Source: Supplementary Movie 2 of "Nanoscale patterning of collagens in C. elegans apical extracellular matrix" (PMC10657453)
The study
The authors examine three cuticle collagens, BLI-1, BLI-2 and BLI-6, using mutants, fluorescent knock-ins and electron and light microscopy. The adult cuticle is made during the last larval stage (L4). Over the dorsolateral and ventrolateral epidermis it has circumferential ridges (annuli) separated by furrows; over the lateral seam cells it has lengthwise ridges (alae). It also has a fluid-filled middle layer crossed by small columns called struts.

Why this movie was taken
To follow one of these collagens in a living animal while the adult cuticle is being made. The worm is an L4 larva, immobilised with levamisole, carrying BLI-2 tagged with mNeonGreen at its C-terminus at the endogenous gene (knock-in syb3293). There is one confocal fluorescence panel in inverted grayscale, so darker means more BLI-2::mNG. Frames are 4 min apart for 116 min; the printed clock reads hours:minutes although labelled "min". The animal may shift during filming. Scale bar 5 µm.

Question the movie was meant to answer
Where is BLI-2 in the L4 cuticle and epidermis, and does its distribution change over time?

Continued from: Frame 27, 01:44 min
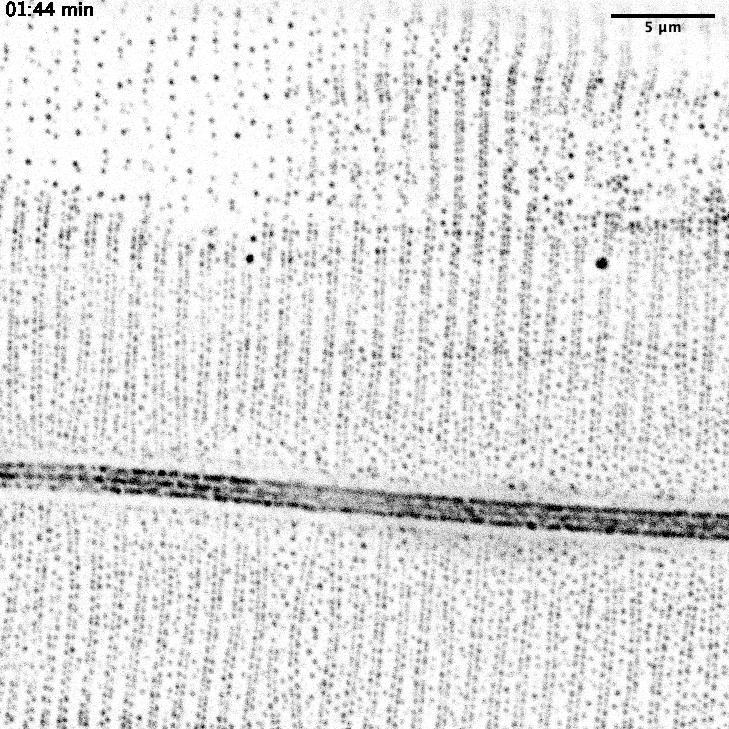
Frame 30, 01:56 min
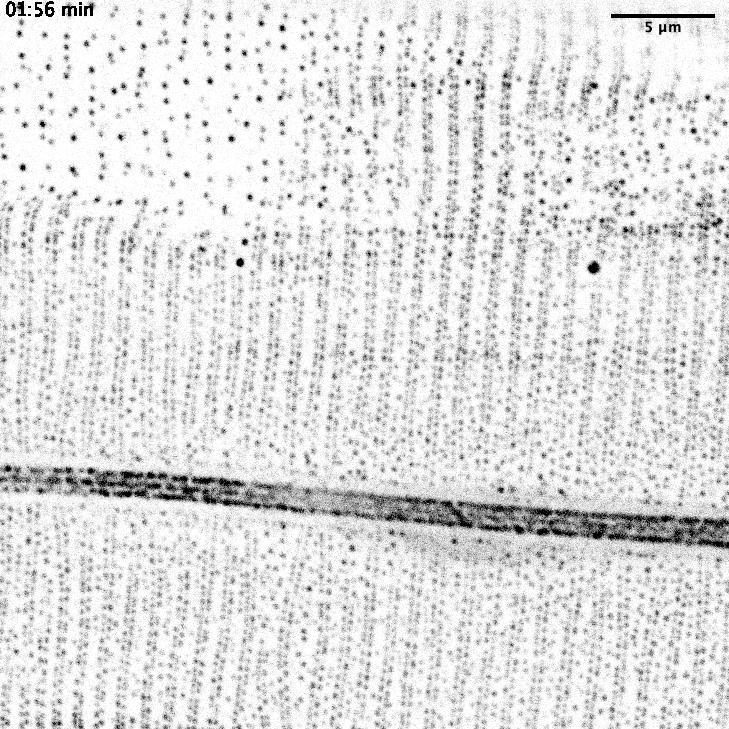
BLI-2 ends the movie arranged as probable strut rows over the epidermis and lengthwise strands over the seam. In the area that had looked blank, the same sparse puncta go on strengthening, by roughly another third, with little new nucleation and almost no stripe signal left between them; their sites are set and still gaining collagen. Elsewhere the pattern is refined rather than changed. More annular stripes resolve into paired rows of separate puncta, with a looser row midway between stripes, and only close to the seam do puncta remain scattered. The paired rows emerge within the stripes, so BLI-2 is probably condensing from diffuse matrix into struts there, although better focus could sharpen rows already present.

Along the densest part of the presumed seam, the two margins stay strong but the middle is mottled, while the other dense stretch keeps three distinct strands. A short oblique link across the strands persists and becomes slightly clearer as it slides with the tissue, so it is probably a local irregularity in the forming alae. A diffuse haze beside the seam may be BLI-2 inside the epidermis or out-of-focus matrix. The large deposits again slide together, about 0.4–0.5 µm, as expected of anchored matrix.

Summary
The L4 epidermis secretes collagens across its apical membrane and arranges them in a new cuticle patterned by annuli and alae. At 00:00, BLI-2 already followed the annuli as diffuse stripes about 1.2 µm apart and formed a fairly smooth band over the presumed seam. From 00:04–00:08, discrete puncta appeared between the stripes and increased until about 01:12–01:40, later toward one body end. Most kept their places as the animal slid, so they are probably matrix-anchored struts or precursors rather than free vesicles. Beyond a few micrometres from the seam they favoured the middle of each inter-stripe space. The stripes themselves split into paired rows about 0.3 µm apart, hinted at by 00:52, clear in places by 01:08 and more widespread by 01:56; their cores paled as their edges held, suggesting that diffuse collagen condenses into rows. Over the seam, three strands about half a micrometre apart emerged by 00:24 and sharpened until about 01:12, probably following the forming alae. From 01:24 to 01:40, puncta nucleated on faint stripes in an area that had looked blank, then strengthened until 01:56. The annular template thus precedes finer assembly. The late blurring of the middle strand in one seam stretch is unexplained; local depth or rearrangement could cause it.

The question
The movie answers much of it. BLI-2 lies in annular stripes over the epidermis and in a band over the presumed seam, and its distribution clearly changes. Each diffuse stripe becomes a pair of punctate rows, with a looser row midway between stripes. This matches the adult arrangement reported elsewhere, two furrow-flanking rows and a more variable central row per annulus [PMC11529277]. The seam band changes from smooth at 00:00 to three strands from 00:24 on. In other work, BLI-2 marks the three alar ridges in adults [PMC11529277], so the strands are probably the prospective ridges. BLI-1, in the companion movie, forms similar stripes and puncta but leaves the seam empty, so the seam strands are a real difference between these collagens. Without furrow, membrane or seam markers, the frames cannot prove that the paired rows flank furrows, or show how much BLI-2 is intracellular. Total signal stays roughly level after the first minutes, so redistribution is better supported than continued net gain, though bleaching could hide new collagen.

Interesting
Puncta appear early along a lengthwise line about 7.5 µm from the seam, already hinted at 00:00, clear at 00:24 and still faintly visible at 01:56. This could mark an underlying boundary, such as a muscle edge, that favours secretion or strut assembly. I am moderately sure of the line, unsure of its cause. Imaging BLI-2 with muscle, hemidesmosome and microtubule markers would test this.

Puncta are denser toward one body end at 00:24, and the other end largely catches up by about 01:40. Assembly may progress along the body, though tilt could mimic this; my confidence is moderate. Whole-animal z-stacks through L4, with the head end identified, would test it.

The formerly blank epidermis assembles its puncta about an hour later than the rest. At 01:56 they are strong and sparse, about one broken row per annulus, with little stripe signal between them. A thinner supply of BLI-2, perhaps over muscle where the epidermis is thin, could give fewer sites that grow larger. I am confident of the delay and the sparseness, not of the cause. Z-stacks with a muscle marker and electron microscopy of the same region could test this.

